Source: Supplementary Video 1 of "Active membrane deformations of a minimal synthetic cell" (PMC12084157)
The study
The authors build a cell-free minimal system by enclosing a reconstituted cytoskeleton in giant unilamellar lipid vesicles (mean radius about 25 µm). The enclosed mixture holds short stabilised microtubules, kinesin motor tetramers, the crosslinker anillin, which gathers filaments into bundles, and ATP with a regeneration system. They study how the membrane and the enclosed network behave together.

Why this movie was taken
It is the basic example of a vesicle containing the active mixture, here 0.8 mg/ml microtubules, 120 nM kinesin and 1.5 µM anillin. There are no living cells. Each frame is a confocal projection, so structures at different depths are overlaid. Fluorescently labelled microtubules are white and the lipid membrane is red. Single panel; 100 frames, 2.5 s apart; the printed clock (minutes:seconds) runs from 00:00 to 04:07. Scale bar 50 µm.

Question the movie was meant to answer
What do the vesicle's outline and the microtubules inside it do over about 4 min, and is there any relation between the two?

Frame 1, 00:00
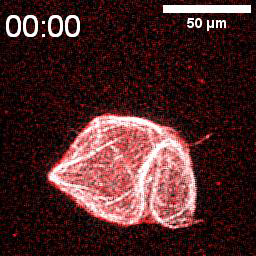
The system is a synthetic, cell-sized compartment: a lipid membrane enclosing a microtubule network that burns ATP. Anillin gathers the short stabilised filaments into bundles; in other work it zips microtubules together whatever their polarity (PMC12402178). In related active gels, kinesin clusters bridge neighbouring microtubules and walk toward their plus ends, so oppositely oriented filaments slide apart and bundles extend, bend and buckle (PMC9730755). A soft membrane with spare area can yield to such forces, while its shape in turn confines and steers the bundles. The movie asks whether outline and network change together.

The vesicle is already far from a sphere. It spans roughly 85 by 65 µm, tapering to a sharp corner at one end and carrying a second, rounded lobe at the other, with a shallow notch between them. Thick bundles line the membrane. Several converge on the sharp corner, and others curve around the lobe and along its boundary with the main body, so filament organisation and membrane shape already match. Bundles pushing from inside probably hold the corner out, though filaments could simply be collecting where the membrane is bent. Thin tubes project from the lobe side, suggesting excess membrane; one carries weak microtubule signal, the other hardly any. The projection overlays depths. In optical sections of a comparable vesicle, filaments concentrate just beneath the membrane, so bundles that seem to cross the middle probably lie on the near or far face.

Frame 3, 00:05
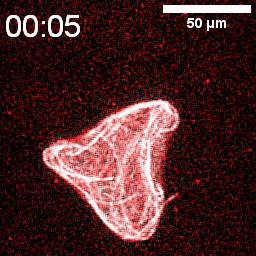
The network is driving large, fast changes in membrane shape, with bundles and outline reorganising together. The sharp corner first advanced about 6 µm as bundles gathered into a narrow spike, then drew back slightly and blunted by 00:05, when bundles curve around inside its rounded end. Bundle extension probably pushed the spike out, and the tip may have blunted because its bundles splayed or buckled under membrane tension.

Meanwhile the lobe and notch disappeared, so they were a passing shape rather than a fixed compartment. The vesicle became three-armed, widening across its original long axis from about 65 to 80 µm. Curved bundles reach into all three arms, and a thick one follows the flank where the lobe had been.

Such large changes within 5 s favour motor-driven bending over passive flicker of a slack membrane. Rotation in the projection may contribute, and correlation alone does not show whether bundles or membrane lead.

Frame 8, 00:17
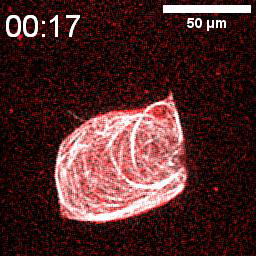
The network is pulling old protrusions apart while raising new ones. The arm that carried the first spike shortened to a small corner by 00:12 and merged into a smooth, convex flank by 00:15. Meanwhile another arm narrowed to a point at 00:10 as bundles converged in it, and by 00:15 bundles ran into two sharp corners on either side of a concave flank. Sliding bundles probably extended and pressed end-on into the membrane at both corners.

The two corners then had opposite fates. Within one 2.5 s step one bundle-filled point was gone by 00:17, its corner blunt, and a thick bundle near it bends in a wide arc, consistent with buckling, although rotation could contribute. The other point survived: it narrowed and moved outward by several micrometres, with bundles running up its flanks and filament signal reaching to within a few micrometres of the tip. A bundle loops below it and leaves a small, filament-poor patch of membrane, so the support is thinning behind the tip even as the tip advances.

The concave flank has largely filled out, making the vesicle more compact, with bundles hugging its boundary.

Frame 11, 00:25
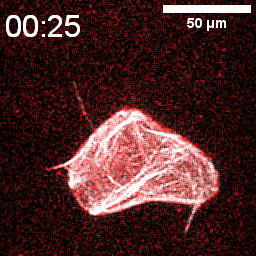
The network is now pulling out thin tubes as well as broad arms. The point that had survived beside the concave flank was first drawn into a short, thin tube at 00:20, with bundles on both sides of its root and filament signal fading along it; the tube and its corner were gone by 00:22. By 00:25 another tube, about 12 µm long, leaves the corner opposite the rounded end. A bundle runs along the flank into its base, while its outer tip shows mainly membrane. A further tube, about 18 µm long, carries microtubule signal and was already mostly formed at 00:22. Bundles pushing end-on probably draw spare membrane into these tubes, though rotation may have brought some into view. The older, faint tube also appears longer.

Meanwhile the thick bundle along the lower flank splayed, and much of it now fans across the face of the body from one corner. Beside it the flank turned concave, with a thinner bundle following the new curve. This fits motors splitting and sliding the bundle while membrane spans its pushed-out ends, but does not show which moved first.

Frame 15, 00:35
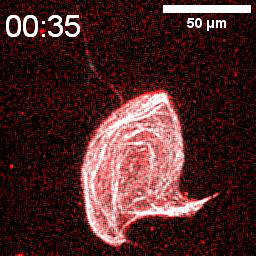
The network is bending as a whole, and the vesicle bends with it. Bundles that ran fairly straight across the body became parallel arches by 00:30, tight nested hairpins by 00:32, and loops around a centre with few thick bundles by 00:35. Such growing bend is expected when aligned bundles extend under confinement and buckle.

The flank inside the arches hollowed inward with them. A rim with membrane but few filaments separated the bundles from that flank at 00:30, hinting that bundles bent away first, though sloping membrane could look similar in projection. The body lengthened from about 60 to 90 µm across the former long axis, while the rounded end narrowed into a bundle-filled spike, so membrane was redistributed.

The microtubule-bearing tube grew from about 18 to 25 µm, then vanished between 00:32 and 00:35, by retraction, merging or leaving view. The other two tube bases moved apart around the outline, so in-plane rigid rotation cannot explain the change; out-of-plane turning may contribute.

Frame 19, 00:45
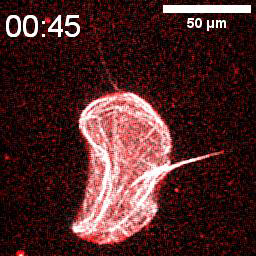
The network is unbending on one side of the vesicle and buckling on the other. The concave flank filled out by 00:40 and the nested loops gave way to an oval lined by bundles. The bundle in the upper spike was not simply drawn back: its end bent over and moved along the outline until, by 00:42, it joined a smooth arch, as expected if an extending bundle is deflected by membrane tension.

The side arm narrowed into a microtubule-filled tube about 30 µm long by 00:45. Its tip swung sideways but gained little reach, so the tube grew mainly as the arm's broad base emptied, probably while anillin zipped its bundles together. At its base the bundle still fans into the body.

The opposite flank was convex at 00:40, kinked at 00:42 and bent inward by 00:45, with a new corner at one end. Bundles there lie about 10 µm inside the membrane edge, again hinting that they buckle first, though sloping membrane could mimic this. The faint tube's base barely moved while the other climbed the flank, arguing against in-plane rotation.

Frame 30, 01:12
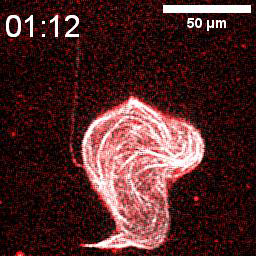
The network keeps making and destroying protrusions, but membrane tubes can outlast much of the bundle signal that probably formed them. The bright side tube reached about 40 µm by 00:50, then lost its fan-shaped root and about half its microtubule signal as it curved by 00:55. From 00:52 to 01:07 the filament signal fell by about another half while the tube's membrane signal held steady, so this is loss of filaments rather than of focus. Bundles probably slid back into the body, leaving a slack tube that straightened, shortened after 01:00 and was gone by 01:10, just after a new spike had grown out beneath it so that it hung from the spike's tip; it may have merged into the spike.

The inward-bent flank deepened into a notch beside a round lobe at 00:50, then filled out as bundles across the body realigned into arches. By 01:07 these converged into that sharp side spike, which blunted into a rounded lobe by 01:12 as its bundles curved into hairpins, repeating the extend-and-buckle sequence. Meanwhile the lower arm narrowed, and its end now carries a bundle-filled sideways point; a new corner caps the top.

The faint tube's base was carried about 50 µm around the outline while its outer part trailed, suggesting a passive tether dragged by membrane flow or turning of the vesicle.

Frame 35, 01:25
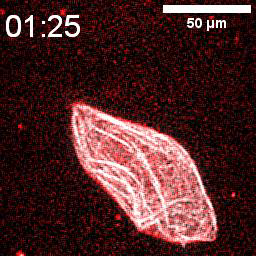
The network is redistributing membrane from one extending arm to another, ending in a spindle-like alignment. The hairpin-filled side lobe merged into a rounded body by 01:15 as its bundles realigned, while the lower arm swung outward, narrowed and extended beyond the field by 01:20. A hollow that opened between two bundle-lined lobes at 01:20 filled by 01:22. Within the next 2.5 s, the arm collapsed to a blunt end with a small nub. Meanwhile bundles converged along both flanks into a new sharp corner at the opposite end, making the body about 110 µm long. Extending bundles probably pushed out this corner, taking up membrane released by the arm.

The sideways point thinned into a microtubule-bearing tube, curved, and was gone by 01:25. Its base and the faint tube's base climbed the flank while the arm swung the opposite way around the body, favouring membrane or network flow over in-plane rotation. The faint tube also faded from view, so retraction and leaving the imaged depth remain possible.

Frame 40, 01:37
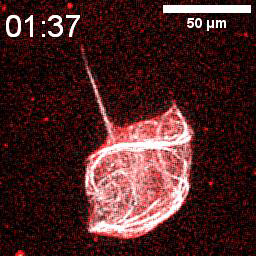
The network is turning a broad corner into a long membrane tube while most of its bundles condense across the body. The spindle's corner sharpened by 01:27, then narrowed into a cone by 01:30 as the main bundles swung across its base instead of filling it. From 01:30 the tip advanced about 25 µm while the cone emptied, leaving a nearly straight, microtubule-bearing tube about 55 µm long. A few bundles probably slid outward in it, with the cone and shortening body supplying membrane.

The bundles beneath it gathered into a single thick cable by 01:37, consistent with anillin crosslinking and motor-driven alignment. The cable lies below a filament-poor membrane rim, so bundles need not line the outline everywhere.

The blunt end rounded by 01:27, with bundles later fanning from one corner. A concave flank at 01:32 filled out by 01:35 as bundles looped beside it, consistent with buckling. Another corner became a bundle-edged point. Out-of-plane turning may contribute.

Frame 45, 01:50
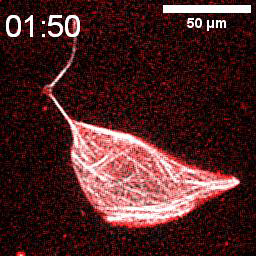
The network is trading a folded, looped arrangement for end-to-end alignment, and the vesicle stretches with it. Bundles coiled into rings beside the thick cable at 01:40, but by 01:42 the cable had splayed and tilted, and by 01:45 the rings were gone. Bundles then converged on a new corner, whose tip advanced roughly 20 µm from 01:42 to 01:50 while the tube base moved the opposite way, leaving the body about 100 µm long. That points to real extension, probably from motor sliding summed along the bundles.

Membrane came partly from failing protrusions: the old upper point shrank to a hook by 01:45. A lower lobe bulged out at 01:42, sharpened around a hairpin bundle by 01:47, then blunted within 2.5 s as bundles realigned along the flank.

The long tube kinked between fairly straight, microtubule-bearing segments as its base moved outward, suggesting compression against drag. A membrane-rich bead marks the hinge, probably where filament bundles meet and slack membrane collects.

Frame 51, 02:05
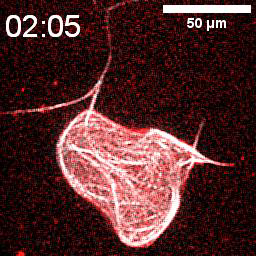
The network is shifting from one broad spike to several thin tubes, and the kinked tube has branched. The spindle's corner bent within 2.5 s and folded into a hook by 01:55, as expected if its extending bundles buckled. By 02:00 the hook had opened into a corner, where two microtubule-bearing tubes grew to roughly 17-19 µm by 02:05; separate bundle ends probably pushed them out.

At the bead, a sprout appeared by 01:52 nearly in line with the outer tube segment, suggesting that bundle slid past the hinge. This supports filament ends meeting there. The branch left the field by 02:00. The junction then moved about 30 µm in one step, shortening the stem from about 40 to 15 µm, so much of the branch's later visible gain reflects junction sliding, perhaps tension-driven, as well as tip growth.

Meanwhile a lower corner sharpened by 01:57, then rounded into a lobe as bundles curved around its end. Beside it, the flank hollowed by 02:05.

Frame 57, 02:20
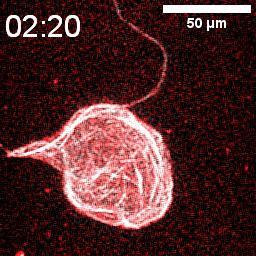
The network is coiling up in the body while it pulls out one new arm, so the boxy vesicle seen at 02:10 becomes a round body with a single tail. Bundles running across the body bent into arches by 02:12 and curled into a tight hairpin beside the hollowed flank by 02:15. That flank swelled into a lobe around ring-like bundles at 02:17, consistent with buckling. By 02:20 the rings had broken up, and bundles curve around much of the roughly 60 by 70 µm body.

The branched tube's stem vanished by 02:07 as the junction reached the body, supporting junction sliding. The two tube bases then separated, and bundles converged on one, drawing its corner into a tapered arm about 30 µm long by 02:20. Extending bundles probably pushed it out.

At the opposite corner, the two short tubes lost most microtubule signal by 02:10, yet their membrane lingered. One was gone by 02:17 and the other by 02:20, as the corner rounded. Membrane again outlasted its probable bundle support: in one tube the membrane signal did not weaken while the filament signal fell, which focus loss cannot explain; the other dimmed in both, so defocus may contribute there.

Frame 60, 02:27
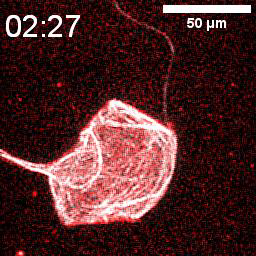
The network is splitting its coiled bundles between a narrowing arm and new corners, so the round body becomes polygonal. By 02:22 the arm reached beyond the field, with bundles sweeping from it along the upper flank. By 02:25 its broad root had narrowed around two nearly parallel bundles, while a thick bundle that had lined the root curved into the body. By 02:27 that bundle formed a deep arc inside the adjoining, stepped flank. It probably slid or peeled from the arm and buckled, letting the emptied root collapse around the remaining bundles, though projection hides its depth.

The rounded lower side flattened between two corners by 02:25. The corner nearer the arm then sharpened, with a bundle along one flank, as if bundle ends stretched membrane between them.

The long tube's base slid about 20 µm around the outline, away from the arm's base. This argues against in-plane rigid rotation. Its fading signal may mean filament loss or defocus.

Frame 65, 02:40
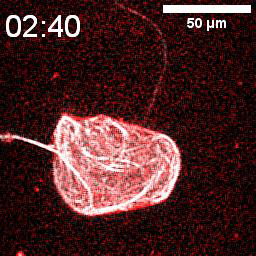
The network is replacing a buckled arc with a straight cable that runs from the arm across the body. The arc opened by 02:30. By 02:32 it appeared as two straighter pieces, one ending midway across the body and one running from the arm to the lower-flank bundle, as if it had snapped or slid apart, though projection cannot confirm a break. The arm's two bundles meanwhile merged into one, probably zipped together by anillin and motors, and a membrane bead sits on the arm, consistent with slack membrane gathering there.

The sharp lower corner lost its edge bundle by 02:32, then rounded by 02:37, repeating membrane collapse after support is lost. At the top, bundles converged into a point at 02:35, curled into a hook at 02:37 and folded into an arch by 02:40, as expected for buckling. A new bundle-lined corner rose beside the arm, leaving the body about 70 by 58 µm.

The long, faint tube's base reversed, sliding about 10 µm back toward the arm.

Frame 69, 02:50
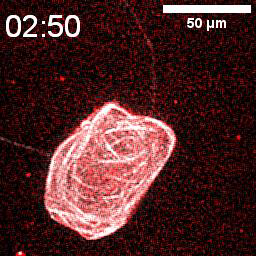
The network is realigning along a new body axis after briefly folding one flank inward, while the long arm fades from view. The corner beside the arm sharpened around a hairpin by 02:42 and bent into a bundle-filled hook by 02:45. Meanwhile the flank next to it hollowed into a V whose two straight bundles met at the notch, like stiff segments hinging. By 02:47 the hook had broadened and membrane had largely refilled the notch, with bundles crossing beneath it. This fits buckling followed by realignment.

The arm stayed bright at 02:42, weakened by 02:45 and was a faint thin tube by 02:47. Its membrane signal fell along with its filament signal, below that of other thin tubes, so it probably thinned and swung partly out of the imaged depth; whether its bundles slid into the body, where near-parallel bundles now line the adjoining flank, cannot be told. A bright knob farther up that flank may be a leftover of its root.

The body lengthened to about 80 µm along a steeply turned axis, yet both tube bases moved only about 5 µm overall, suggesting reshaping rather than in-plane rigid rotation.

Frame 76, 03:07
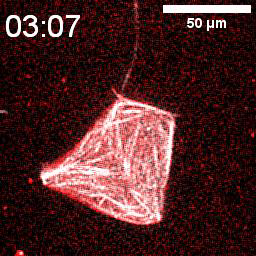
The network is redistributing its bundles from the ends and rim of an elongated body into corners, drawing the vesicle into a kite-like polygon. At 02:55 thick bundles lined the blunt lower end. By 03:00 they ran across the body above a membrane pocket that had lost thick bundles but kept fine filaments; it lasted until 03:05 as a shrinking point and had merged into the lower flank by 03:07. A protrusion therefore shrinks over several frames once its thick bundles leave, rather than at once.

From 03:02 bundles fanned from one corner across the body. Its tip advanced only a few micrometres while both neighbouring flanks straightened or hollowed, so bundles probably acted as struts with membrane stretched between them. Looped bundles bulged the opposite flank at 03:05, then straightened with it by 03:07. Two short tubes appeared near the upper corner by 03:00 and had mostly gone by 03:05.

The faint tube's base slid about 20 µm to the apex. The arm was a stub by 02:52, yet a microtubule-bearing segment reappeared at the field edge from 03:00, so its outer part probably persists, with the stretch between lying out of the imaged depth or detached.

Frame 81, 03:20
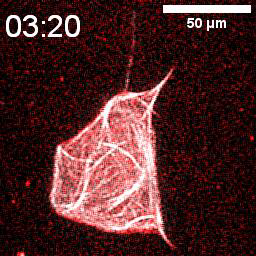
The network's fan of struts buckles at one end of the vesicle while an edge cable extends at both ends of the other, drawing the body into two opposed horns. The corner held by the fan folded into a hook by 03:10 and rounded by 03:12, as its thick bundle bent from nearly straight into an S and then an arch, as expected when an extending bundle is compressed. The neighbouring lower flank hollowed beneath the arching bundles, deepest at 03:15, yet membrane refilled the notch by 03:17 while the arch persisted and curled toward a ring. Inward-bent bundles therefore need not hold membrane in, though the arch may lie on another face.

Meanwhile bundles condensed along the flank joining the two corners opposite the fan, which curved inward. Tip-to-tip distance rose from about 60 µm to 70 µm by 03:15, then reached roughly 100 µm by 03:20 as both corners thinned into spikes and the flank straightened. Opposite advance fits motor sliding summed along the cable, with mainly membrane in the last few micrometres of the lower tip.

The apex corner slid about 17 µm from the faint tube's nearly stationary base by 03:10, so bundle-driven corners can move independently of old tubes.

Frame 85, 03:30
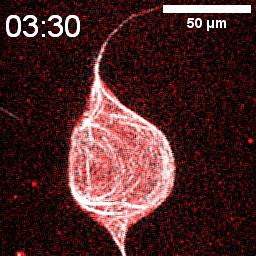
The network is drawing out both horns while its remaining bundles curl into a rounder body between them. The lower horn left the field by 03:22 and its root broadened into a bundle-edged cone by 03:30. The upper horn became a curved, microtubule-bearing tube at least 55 µm long. Its tip advanced about 20 µm by 03:25 while its root moved away across the body, so tip growth and root movement both lengthened it.

The straight edge cable bowed outward as its ends separated, fitting continued extension with buckling between anchored ends. Opposite it, two corners collapsed into one lobe; a notch beside a sharply kinked bundle at 03:27 filled by 03:30. The body now bulges on both sides of the horn axis; turning about that axis could contribute. Bundles arch across the cone bases, and the earlier arch opened against the flank rather than closing into a ring.

The faint tube's base met the horn root by 03:25, then disappeared, by merging or leaving focus.

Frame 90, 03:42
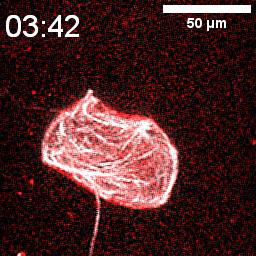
The network is dismantling both horns and regrouping across the body, so the spindle becomes a broad, cornered shape about 75 µm wide. The upper horn's visible tube fell from about 55 to 25 µm within 2.5 s, partly perhaps by defocus. It held near that length until 03:37, then shrank to a nub by 03:42. The lower horn's cone narrowed around two bundles and became one thin tube still reaching beyond the field, probably as filaments slid out of its root and others zipped together.

On the flank between them, a thick bundle kinked at 03:32 and hooked around a deep notch at 03:35. By 03:37 it had curled into a ring while membrane refilled the notch. The ring then opened into a nearly straight cable by 03:42, ending at a sharpened corner: buckling, then realignment, within about 10 s.

A faint tube running in from the field edge visibly met the upper flank by 03:37, so the bright segment seen there earlier was probably still attached, with its connection out of focus.

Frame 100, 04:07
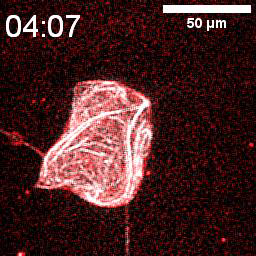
The network is still remodelling the membrane as the movie ends. The upper nub was gone by 03:47, and bundles aligned along the flanks, drawing the body into a wedge about 90 µm long by 03:50. By 03:55 its straight lower flank had hollowed beneath parallel arches, making a crescent, as expected for buckling. Arched bundles then gathered into thick cables, one spanning the body into a blunt horn by 04:02. By 04:07 the horn had rounded off with bundles curving around its end, while two cables met in a new opposite corner and a hairpin formed beside one.

Both tube bases first slid the same way around the outline, so rotation may contribute here; the lower one then reversed, which rigid in-plane turning cannot explain. A bead on the side tube probably holds slack membrane.

Overall, outline and bundles change together for four minutes without settling: extending bundles probably raise protrusions, and buckling or realignment lets them collapse. Membrane tubes often persist, and causality remains inferred.

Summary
A soft lipid vesicle encloses short microtubules that anillin bundles. Kinesin, whose clusters slide oppositely oriented filaments in other active gels (PMC9730755), probably makes the bundles extend, bend and buckle against the membrane. The vesicle never settles: even after drift is removed, its silhouette changes by about 14% in each 2.5 s step, while projected area varies by only about 6%. At 00:00 it has a bundle-filled corner and a rounded lobe, and within 5 s the outline is three-armed. Bundles arch into loops by 00:35 while one flank hollows, and by 00:45 a microtubule-filled tube about 30 µm long stands beside a new inward bend. Spindle-like extension follows at 01:25 and 01:50, then a branched tube whose junction slides toward the body (02:00–02:07). Bundles coil in a rounder body by 02:20, line an elongated one at 02:50, buckle in a collapsing corner at 03:10, draw out two opposed horns by 03:20, and dismantle them by 03:42. At 04:07 thick cables converge on a fresh corner. Extension probably raises protrusions; buckling, splaying or realignment probably lets them collapse, often within one to four frames.

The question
The outline changes continually among lobed, spindle, polygonal and tubular shapes, while the bundles repeatedly align, bend, coil and realign. The two are related: bundles converge in growing corners (01:25, 01:50, 03:20), curve inside hollowing flanks (00:35, 00:45), and bend or leave as protrusions collapse (00:17, 03:10, 03:37–03:42). Bundles 9–14 µm inside the edge run parallel to the outline of the same moment (mean alignment 0.45, where 1 is parallel) but hardly to outlines from other times (0.08). The match is imperfect, because membrane can refill a notch while bundles stay arched (03:17), and thin tubes persist with little filament signal (01:02, 02:12). The movie answers the question partly: co-variation is clear, but cause is not. It has no passive control or force measurement, 2.5 s steps rarely resolve which moves first, and projection hides depth, out-of-plane turning and area exchange. Optical sections of a comparable vesicle show filaments concentrated under the membrane, so bundles drawn across the body here probably lie on its near or far face.

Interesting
1. Some membrane tubes outlast much of their microtubule signal. In the side tube (00:52–01:07) and one short tube (02:05–02:15) filament signal fell by about half or more while membrane signal held, which defocus cannot explain. Bundles probably leave before slack membrane retracts. Fairly sure of the loss, less of where the filaments go. The arm that faded at 02:47–02:50 is not such a case, as both signals fell. Fast volumetric imaging with membrane-tension measurements could test this.

2. The branch junction slid about 30 µm in one step, shortening the stem (02:00–02:07), and membrane-rich beads sat on tubes (01:50, 02:40, 04:07). Tension may zip tubes together while beads store slack membrane. A three-dimensional view of the vesicle at about 02:02 shows a true three-way junction, so the movement is fairly certain; its mechanism is not. Changing osmotic slack or pulling tubes with optical tweezers could test it.

3. Tube bases moved around the outline, sometimes apart or reversing (00:35, 02:27–02:40), while a nearby corner slid past a nearly stationary base (03:10). Network-driven membrane flow could carry them. Rigid in-plane rotation is unlikely, but out-of-plane turning remains possible. Tracking membrane-bound beads in 3D, with and without ATP, would separate flow from rotation.

